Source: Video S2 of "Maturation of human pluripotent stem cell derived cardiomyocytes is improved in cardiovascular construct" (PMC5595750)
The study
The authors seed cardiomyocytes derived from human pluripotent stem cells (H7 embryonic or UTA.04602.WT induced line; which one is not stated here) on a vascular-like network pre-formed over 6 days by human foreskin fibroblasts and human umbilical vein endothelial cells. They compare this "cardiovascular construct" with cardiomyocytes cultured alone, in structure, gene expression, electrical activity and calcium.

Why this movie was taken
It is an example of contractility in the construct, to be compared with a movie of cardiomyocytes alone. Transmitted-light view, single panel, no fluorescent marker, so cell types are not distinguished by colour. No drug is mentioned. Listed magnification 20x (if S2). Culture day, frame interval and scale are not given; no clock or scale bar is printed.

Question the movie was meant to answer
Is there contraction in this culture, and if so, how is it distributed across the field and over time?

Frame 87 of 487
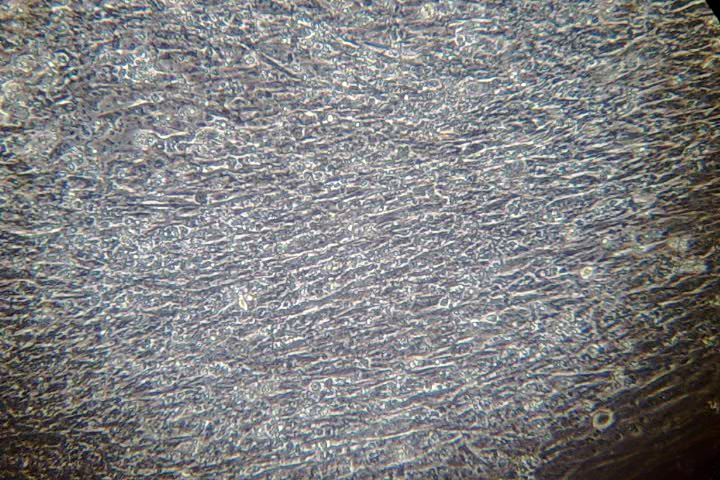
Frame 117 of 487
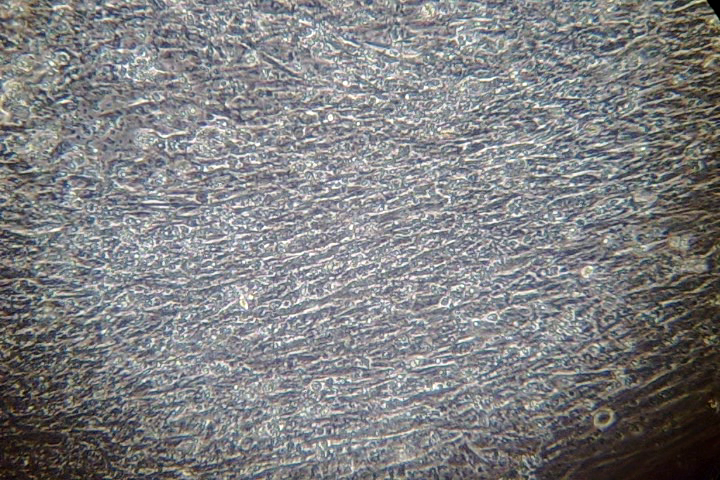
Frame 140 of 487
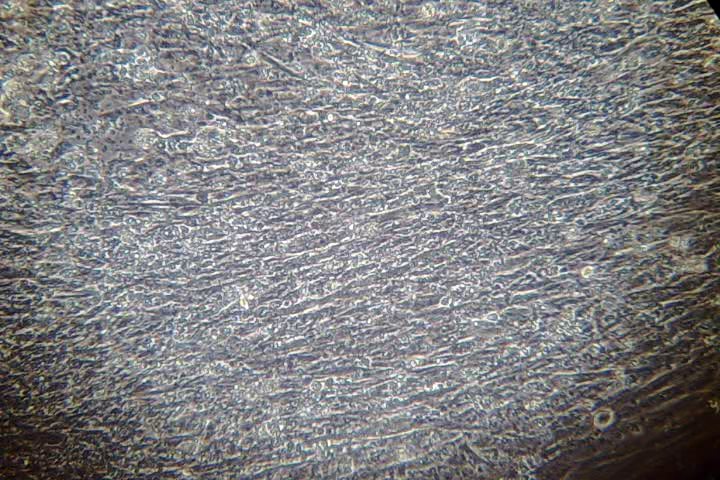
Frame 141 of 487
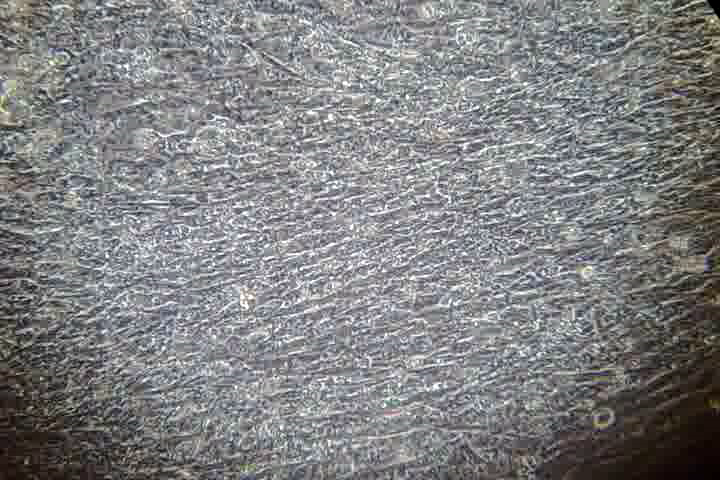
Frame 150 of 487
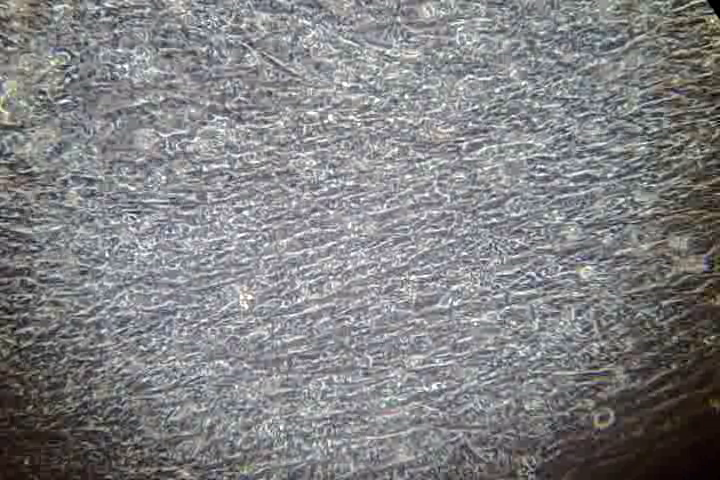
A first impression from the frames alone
Only a narrow band shortens while much of the moving field is stretched, so synchrony may be mechanical. Seen in frames, as measured in the notes: during each beat the band next to the patch is compressed by a few per cent, rows farther out are stretched, and displacement points toward the patch. Established knowledge: mechanical pull through a connected sheet travels much faster than video can follow. Inference: a limited group of cardiomyocytes in or beside the patch could drag a largely passive bed. Near-simultaneous movement across most of the field would then not show electrical coupling of the whole field. This is a real alternative to the one-coupled-sheet reading.

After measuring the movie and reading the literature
Beating heart-cell sheet shortens in patches, stretches between
In all four measured beats of this heart-cell sheet, several separate patches shrink while strips between them are stretched, so moving together does not show that every part contracts; the shrinking is not confined to one band as first proposed, and which cells are active was not tested.

When a heart-cell sheet beats, moving and contracting are different things: tissue can be carried or stretched by its neighbours. The first reader proposed that only a narrow band beside a disordered patch shortens and drags a passive bed. The decisive tests, calcium or troponin imaging of this field or cutting the layer, do not exist, so what is active is inferred.

The core measurement holds. Areal strain, blind to camera drift and rotation, shows a compressed band beside the patch (up to -3.1%) and a stretched band outside it (up to +2.1%). The map repeats in four of four complete beats at r 0.99-1.00 and vanishes between rest periods. About 26% of the field shrinks and a similar share expands by more than 0.5%.

"Only a narrow band" does not hold. Five compression minima lie off the grid edge, one of them in the rows beyond the stretched strip. That far focus shortens along the rows. Synthetic frames show the tracking does not invent it, and a uniform passive sheet predicts about a quarter of its shortening. I infer an active site there, at about 70%.

Several results cut the other way. The focus lies near the frame edge, and a soft or loosely attached spot could mimic it. The passive model also misses the other bands. The focus relaxes 2-3 frames late in four of four beats, but stretched lower-left tissue is late in two of those beats, so lateness is weak evidence. The main band narrows mostly across its rows. The far lower right is fitted nearly to noise as passive tissue, as the first reader would expect.

Both other movies, two of two, contain shortened and stretched zones: many in the second construct movie, fewer and mostly in one corner in the monoculture. The pattern is therefore not specific to the construct.

Stretched tissue may be non-muscle cells or cardiomyocytes losing a tug-of-war; strain cannot say. Nearly simultaneous onset cannot separate electrical from mechanical spread at this unknown frame rate. The caution that synchronous movement does not prove whole-field electrical coupling is sound, but the movie does not favour mechanical synchrony. Electrode-array activity is reported synchronous in the paper.

The paper calls the beating large-area and synchronous; I found no strain or stretch in what I read. Compressive centres flanked by tensile zones are already published (PMC6895104), as is strong cells stretching weaker neighbours (PMC9299844). Only the example is new.

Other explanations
1. First reader's version: active cells only in or beside the patch (about 20%). For: strongest band beside the patch, stretched strip beyond; the far lower right is fitted nearly to noise by a passive sheet (0.083 vs 0.056 px); late relaxation in stretched lower-left tissue suggests lateness may be passive recoil. Against: the separate foci, above all the one in the far rows; survives if that spot is soft or loosely attached.
2. Whole field active, uneven only in strength: a sub-case of the main reading, not excluded. For: heterogeneous motion despite uniform action potentials on rigid dishes (PMC9299844). Against: nothing measured here.
3. Drift, focus or codec artefact (<2%). There are about 3 px of drift and 10-frame codec steps, but the strain repeats at r 0.99 at different codec phases and is absent at rest. Timing to one frame is less safe than the maps.
4. Synchrony carried mechanically rather than electrically: not testable. Onsets within about one frame, at unknown frame rate, fit either.

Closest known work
Nearest: PMC6895104 (opened): image correlation on beating cardiomyocyte tissue finds compressive strain at the contraction centre with tensile strain on either side, and maps several contraction origins. Same pattern and kind of method. Left as new here: only the example, in cardiomyocytes on a vascular-like network.
PMC9299844 (opened): human iPSC-cardiomyocyte monolayers on rigid surfaces have homogeneous action potentials but heterogeneous motion; their model has strong cells shortening and weaker neighbours stretched. Same principle; differs in stressing multiphasic motion, not seen here.
PMC12141862 (opened): cardiomyocyte-fibroblast co-culture strain maps, heterogeneous, some regions near zero principal strain.
PMC3123623 (opened): cardiomyocyte groups joined by fibroblasts synchronise; electrical and mechanical routes discussed.
PMC8886216 (opened): motion analysis; nothing on passive stretch in the passages read.

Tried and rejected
Drift, rotation and codec freezing as causes of the strain. Rest-to-rest null maps. Synthetic warp to see whether tracking invents the far focus: it does not. Passive-sheet fits over three Poisson ratios, three stiffness ratios and five adhesion strengths; all assume uniform properties, and they fail in the main and stretched bands as well as at the far focus. Late relaxation as a mark of an active focus: downgraded, because stretched lower-left tissue shares it in two of four beats. Wave propagation could not be resolved. A check returned no output and was rerun.

